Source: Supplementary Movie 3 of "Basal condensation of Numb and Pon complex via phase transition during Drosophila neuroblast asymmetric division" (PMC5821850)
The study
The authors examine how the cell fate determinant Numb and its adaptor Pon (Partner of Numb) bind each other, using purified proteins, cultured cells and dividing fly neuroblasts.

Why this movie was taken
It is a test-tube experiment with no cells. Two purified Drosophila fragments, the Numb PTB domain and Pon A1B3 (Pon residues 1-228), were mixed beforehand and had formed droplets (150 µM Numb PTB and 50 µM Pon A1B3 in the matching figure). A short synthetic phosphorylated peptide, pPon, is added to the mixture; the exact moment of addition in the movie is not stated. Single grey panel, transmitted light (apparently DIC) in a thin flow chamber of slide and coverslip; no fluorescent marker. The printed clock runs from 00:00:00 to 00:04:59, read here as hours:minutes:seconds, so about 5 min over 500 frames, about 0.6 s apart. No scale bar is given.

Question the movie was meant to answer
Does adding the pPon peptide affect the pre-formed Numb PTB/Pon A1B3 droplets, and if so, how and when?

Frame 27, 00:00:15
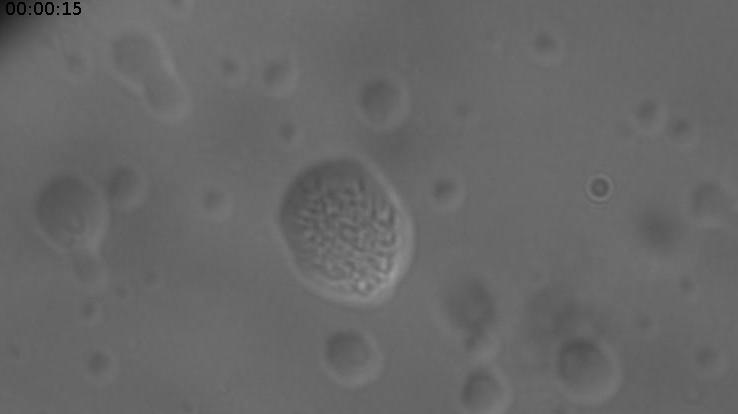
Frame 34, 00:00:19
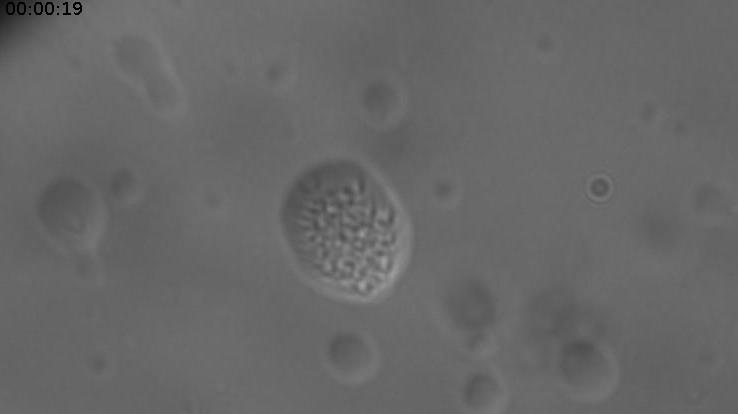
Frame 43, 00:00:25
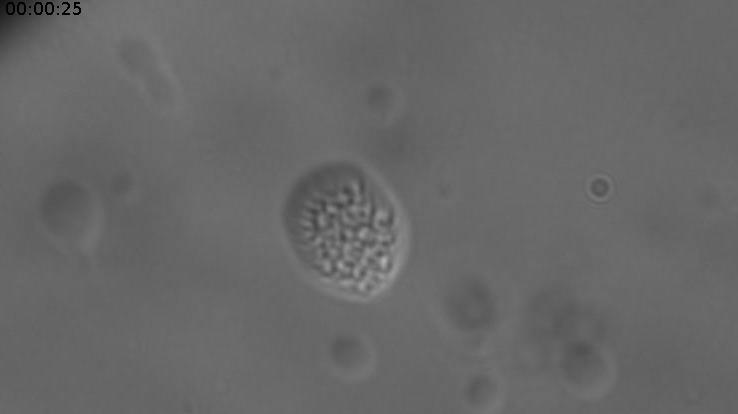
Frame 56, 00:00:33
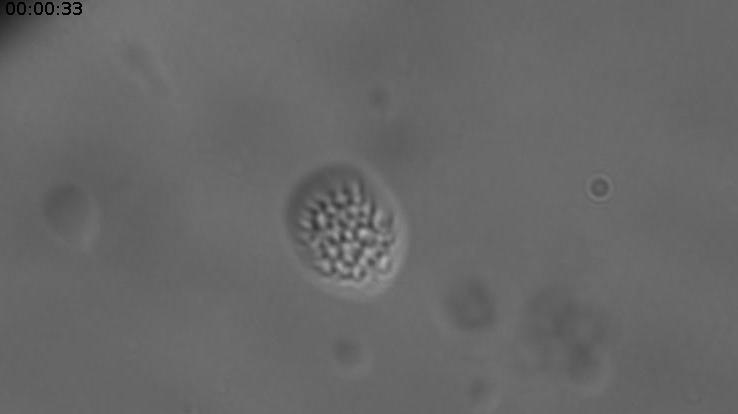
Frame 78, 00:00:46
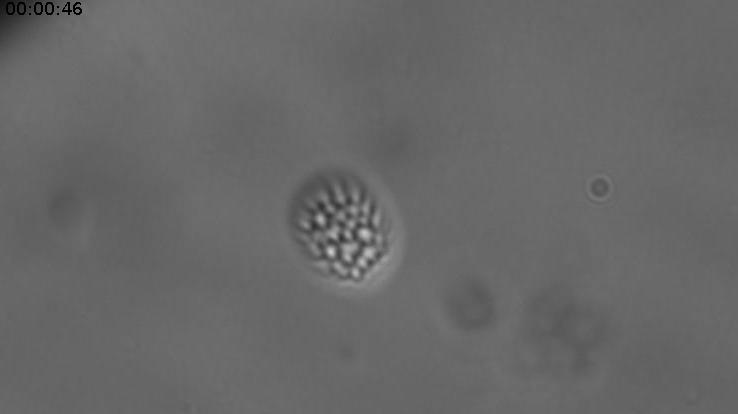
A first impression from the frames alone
The largest droplet breaks up internally all at once into a winding pattern, then coarsens almost in place, like a weakened network separating rather than a liquid simply dissolving. Seen: an even interior becomes finely winding across most of the droplet within about one frame near 14 s. The domains then sharpen at nearly constant spacing until about 19 s. By 46 s they have become discrete pockets with narrow walls, and many can be followed at the same positions. Established: demixing that starts everywhere at once is expected beyond a stability limit, and in viscoelastic phase separation a slow network forms a sponge that shrinks. Inference: pPon enters faster than protein leaves and lowers crosslinking through the bulk, so the dense phase itself becomes unstable. Plain surface dissolution predicts no such pattern. The background asks only whether the droplets are affected, so this route is not explained by it. It rests on one droplet.

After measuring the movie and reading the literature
Dissolving protein droplet first fills with tiny pockets
Within about a second of the first sign that the peptide is acting, the largest protein droplet fills with a fine winding pattern that becomes separate pockets, disappears and leaves a smooth droplet that then fades; the paper prints similar pocketed droplets without describing them, and similar pockets are known in other condensates after fast changes.

The cause of this pattern is untested. Whether the pockets are dilute could not be shown: the optical polarity test failed its own control, and pockets look bright here but dark in Supp. Fig. 6f. Nothing in a single DIC plane says how deep the pattern lies.

What is seen is firm. Small droplets start to fade at frame 24, about 13.8 s (8 averaged). The largest droplet shows a faint pattern at frame 25 (correlation 0.50 with frame 27; null spread 0.06) and a plain one at frame 26, at least as strong in the centre as near the edge. Power then rises about sixfold by frame 34 while spacing rises 6%; spacing later grows from 11.4 to 16.3 px by frame 102. Positions are persistent. Focus change or a splice does not explain it. Of 6 droplets measured, 1 fills, 1 is partly textured and 4 are not, though discs in the small ones were too small to be decisive.

Similar texture is printed in 3 droplets with hexanediol and 2 with Pon A1B2 and pPon, so it is not peculiar to this movie or to pPon.

I favour transient vacuolation (about 60%): conditions change faster than protein can leave a large droplet, pockets form, their number falls from 47 to 4, 1 is clearly seen to open at the margin, and a smooth droplet remains and fades. Known examples are PMC9908939, nearest, and PMC10275875.

Several results count against this or against the first reader. Onset is not later in the largest droplet here: the left one starts in the same frame, although 2 of 2 smaller droplets start first in Fig. 5c. Fluorescence recovery in the paper is slow (about 60% in 67 s), which makes demixing over 10 µm in a second hard unless the peptide loosens the phase first. Bulk entry is doubtful too: about 20 µm of free diffusion against a half-width near 60 µm (inference). A surface layer, or a surface instability with no new phase, remains open. A spinodal route is possible but the rise takes one or two frames. For a viscoelastic network, 1 pocket stayed three-lobed for about 11 s but then rounded within about 4 s.

The paper pictures the pockets and says only that droplets disperse. What is new is the timing and spacing in one droplet, so I score it as a new case of a known kind. Labelled protein and peptide in fast depth stacks would decide.

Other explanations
1. Location: pattern only in a thin layer at the free surface or glass contact, about 50% (overlaps with the best reading and with rivals 2 and 3). For: with the 150 µm bar I estimate 0.9 µm per px and a half-width near 60 µm; free peptide would diffuse about 20 µm in 1.2 s (assumed 200 µm²/s); marginal streaks point radially. Against: a flat droplet, or unseen build-up after 6-12 s, allows bulk entry. Needs depth sections; cannot be run on DIC.
2. Surface wrinkling or flow-driven convection with no new phase, about 20%. For: onset coincides with peptide arrival; speed is hard to reach by diffusion; polarity gives no support for dilute pockets. Against: positions nearly fixed and isolated round inclusions in a smooth droplet in Supp. Fig. 6f.
3. Wetting film breaking under the droplet at the glass, about 12%. For: plain rim, pinned outlines, loss inward from the margin. Against: under-droplet access should be slow.
4. Focus, splice or compression artefact, under 2%. Against: steady focus at onset, flat background and speck, similar texture in separate printed experiments.
5. Plain surface dissolution alone, about 3%: predicts no internal pattern; fits only the last stage and the 4 untextured droplets.

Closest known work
Nearest: PMC9908939 (opened, passages read), Nat Commun 2023: fast composition or temperature change with slow diffusion makes dilute droplets nucleate inside condensates, more in larger ones; they fuse with each other and with the outer phase. Same: rapid change, many pockets, largest droplet affected most, loss of pockets. Differs: RNA/PEG and stress-granule systems, dilute content shown by labels, nucleation rather than a winding onset, no competing ligand. Left as new: a field-filling fine texture within about 1 s in one dissolving Numb/Pon droplet, with spacing nearly constant at first.
PMC10275875 (opened, passages read), Nat Commun 2023: vacuoles appear, grow and burst at the interface in enzyme-cut DNA droplets; differs in repeated, osmotically driven cycles.
PMC11733949 (opened, passages read): swelling and dissolution regimes with salt; no vacuole passage returned.
PMC13173654 (search abstract only): polymer-blend spinodal decomposition and dissolution.
No closer case in my searches, which cover only openly licensed titles and abstracts.

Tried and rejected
DIC polarity, tried three times: crashed, unclean control, rerun with isolated controls. Controls disagreed in sign, so the positive control failed and the null pocket result is not used as evidence. Topology by thresholding showed no clear bicontinuous-to-pocket change. Texture numbers for Movies 1-2 (medians 1.69 and 10.14) are confounded by edges and shading, so only the visual comparison is used. Texture in small droplets uses discs smaller than one wavelength. The small rises in the a check metric for small droplets mix in shrinkage. Droplet area after f140 is threshold-limited. Movies 4-6 were not opened: their captions describe fusion and fluorescence recovery without peptide.

